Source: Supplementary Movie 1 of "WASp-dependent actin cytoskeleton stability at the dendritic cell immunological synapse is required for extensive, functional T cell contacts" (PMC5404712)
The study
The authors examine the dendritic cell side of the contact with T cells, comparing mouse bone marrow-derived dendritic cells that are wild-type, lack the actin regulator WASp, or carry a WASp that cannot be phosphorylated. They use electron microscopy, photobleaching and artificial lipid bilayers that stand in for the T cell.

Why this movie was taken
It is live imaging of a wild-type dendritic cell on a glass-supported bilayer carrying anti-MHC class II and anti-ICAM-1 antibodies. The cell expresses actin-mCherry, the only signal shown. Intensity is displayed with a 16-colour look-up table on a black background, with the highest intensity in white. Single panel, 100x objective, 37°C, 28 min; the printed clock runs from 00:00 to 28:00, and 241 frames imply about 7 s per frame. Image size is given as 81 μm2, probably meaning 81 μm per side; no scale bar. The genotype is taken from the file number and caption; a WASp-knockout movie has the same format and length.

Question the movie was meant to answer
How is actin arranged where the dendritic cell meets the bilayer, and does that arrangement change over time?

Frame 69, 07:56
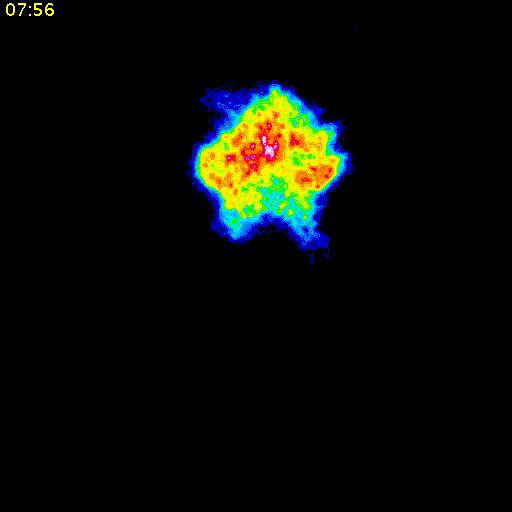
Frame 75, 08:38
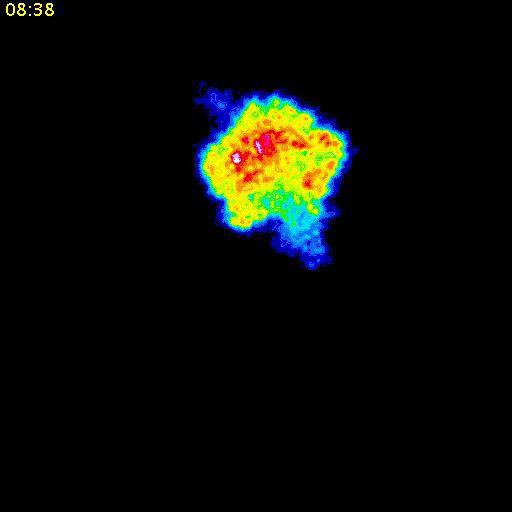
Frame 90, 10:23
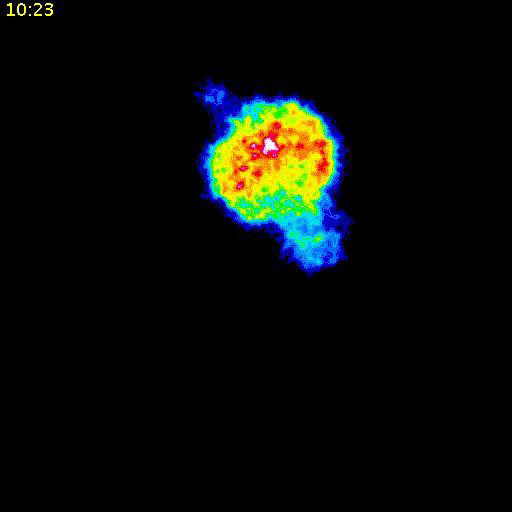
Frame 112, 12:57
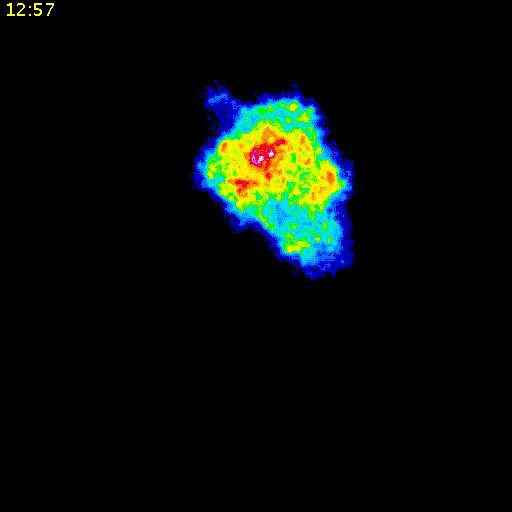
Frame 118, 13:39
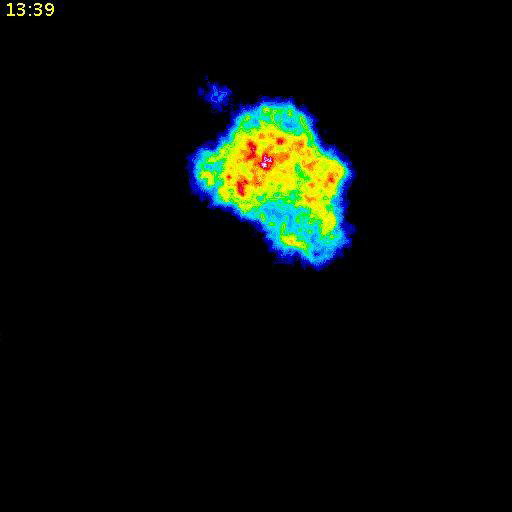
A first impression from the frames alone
The core is repeatedly lost and refilled at one place, as if something longer-lived marks it. Seen: the strongest actin forms at an inner site at 06:32, breaks up, and returns at 07:56 and 10:23. It then goes through patch, string, band (17:30), compact core (18:19-19:22), near loss (22:24), two thin foci (27:11) and a patch again by 27:32-28:00. Across 18 min the place drifts only about 3 µm while its contents change within tens of seconds. The notes' measurement agrees: the broad pattern correlates at about 0.85 after 3 min, while the fine pattern loses half of its 7 s correlation. Established: in dendritic cell podosomes, integrin arrays can outlast actin cores and host new ones (PMC4179490). Inference: a slower marker, such as clustered MHC II or ICAM-1, an adhesion, membrane curvature or a bilayer defect, re-seeds nucleation. The companion cell that is probably the WASp knockout also keeps a broad zone, so the marker may lie upstream of WASp.

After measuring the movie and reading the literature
Bright actin zone persists; spots inside it flicker
In the one wild-type dendritic cell filmed on this bilayer, an off-centre patch of strong actin persists for over 20 minutes and dims but is never lost, while small bright spots inside it fade and often come back to the same place within a couple of minutes, which does not by itself require a hidden marker.

No movie of this paper contains a candidate marker channel, so whether something longer-lived marks the core cannot be tested directly. What can be tested is whether the core is lost, and whether foci return to a place more than expected.

The zone is real and steady in this one cell. From frame 57 it stays within 1.5 um of one position in 92% of frames. Its broad pattern still correlates at 0.62 after 18 min, while detail below 0.5 um fades within a minute.

The zone is not lost. A 1-um-radius window on it exceeds the contact average in 185 of 185 frames. Frame 106 looks empty because the whole contact dims. Frame 193 is different: the core itself dips while the periphery is normal, but only briefly and still at 1.28 times the periphery. So there is flicker, not disappearance.

Small foci do come back. After at least 63 s of vacancy, 37 of 68 separate events refill within two minutes, against 0.19 at matched sites with no recent focus. After 119 s it is 8 of 23 against 0.12, and after 182 s 0 of 10. Positional memory beyond random foci in the zone lasts several minutes and is gone by 12-16 min.

Does this need a marker? Surrogate movies with the same space-time spectrum but no marked sites also show return excess, 0.22 +/- 0.06 at 63 s. The real value, 0.30, is 1.3 SD higher, which is neither a clear excess nor evidence against a marker. My test also has limits. Ten added blinking sites are visible at 119 s but not at 182 s, so silence after three minutes does not exclude a sparse marker. Surrogates fit the knockout badly, where foci return less than predicted. I therefore call the cause undecided, with ordinary focus lifetime the simplest account (about 65%) and an integrin framework contributing at about 30%.

The cell inferred to be WASp-knockout also keeps a broad zone (0.70 at 18 min), but as an arc beside a dark, probably nuclear oval. Cell geometry could place it, so 'upstream of WASp' is untested.

The source paper says only that podosomes are dynamic here and shows podosomes and MHC II clusters in fixed cells. Return of dendritic podosome cores to sites on a lasting integrin array, about 17% of sites, was already shown with both proteins imaged (PMC4179490). What is left is an actin-only example from one cell on a different surface. I score it low.

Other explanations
1. Integrin/adhesion framework re-hosting cores (known in DCs, PMC4179490): about 30% as a contributor. For: 37 of 68 and 8 of 23 returns against 0.19 and 0.12; lab-frame memory slightly longer than cell-frame; knockout lacks return excess. Against: excess not clearly above surrogates; 0 of 10 after 182 s; no integrin channel.
2. Geometry, thickness or apposition places the zone (about 50%, compatible with the best explanation and rival 1). For: zone about equally steady relative to cell and glass (SD 0.66, 0.70 vs 0.82, 0.70 um); knockout arc beside a dark, probably nuclear oval. Against: fine memory beyond random-in-zone; no volume dye.
3. Central MHC II cluster: about 10%. For: fixed cells show it with podosome rings. Against: not imaged live; no clear ring here.
4. Bilayer defect: about 5%. Against: over 1-241 the zone is steadier in the cell frame (0.74, 0.81 um) than the lab frame (1.18, 0.90).
5. Display/global dimming: explains frame 106, not frame 193 or focus turnover.

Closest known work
PMC4179490 (opened by passage search), nearest: DC podosome actin cores last 196 s on average; beta2 integrin arrays outlast them and about 17% of sites (810 podosomes, six plaques) host a returning core. Same: short-lived DC actin foci returning to a site. Differs: glass dishes, integrin and actin imaged together. What remains new here is only an actin-only, one-cell example on an anti-MHC II/anti-ICAM-1 bilayer, over 1-2 min gaps; the rates are not comparable because vacancy is defined differently.
PMC5404712 (source, read): podosomes dynamic on this bilayer, no recurrence analysis.
PMC13220446 (passages): stable central CD40 cluster encircled by actomyosin rings in the DC synapse; no actin-focus recurrence in the passages read.
PMC8366227 (passages): review; nothing on refilling in the passages read.
PMC3206032 (abstract opening only): integrins engage downstream of ventral actin waves, other cells.

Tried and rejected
Top-N vacancy test: excess return even after 238 s (0.22 vs 0.15), but a focus leaving the top 8 need not vanish; replaced by a contrast-based test. Removing the separate right-hand focus barely changed it; that focus persists for minutes from about frame 151, wandering about 1-2 um. 'The core is emptied only by whole-cell dimming' was rejected for frame 193, which is core-specific. 'The test sees markers after 182 s' was narrowed: true for 25 strong sites, false for 10. Injecting the same number of blinking foci at fresh positions gave smaller differences (63 s: 0.46/0.26, 0.37/0.28, 0.44/0.21) than at fixed positions (0.67/0.20, 0.61/0.16, 0.57/0.16); the real 0.49/0.19 lies between, so it does not decide. A check returned no output and is unused.

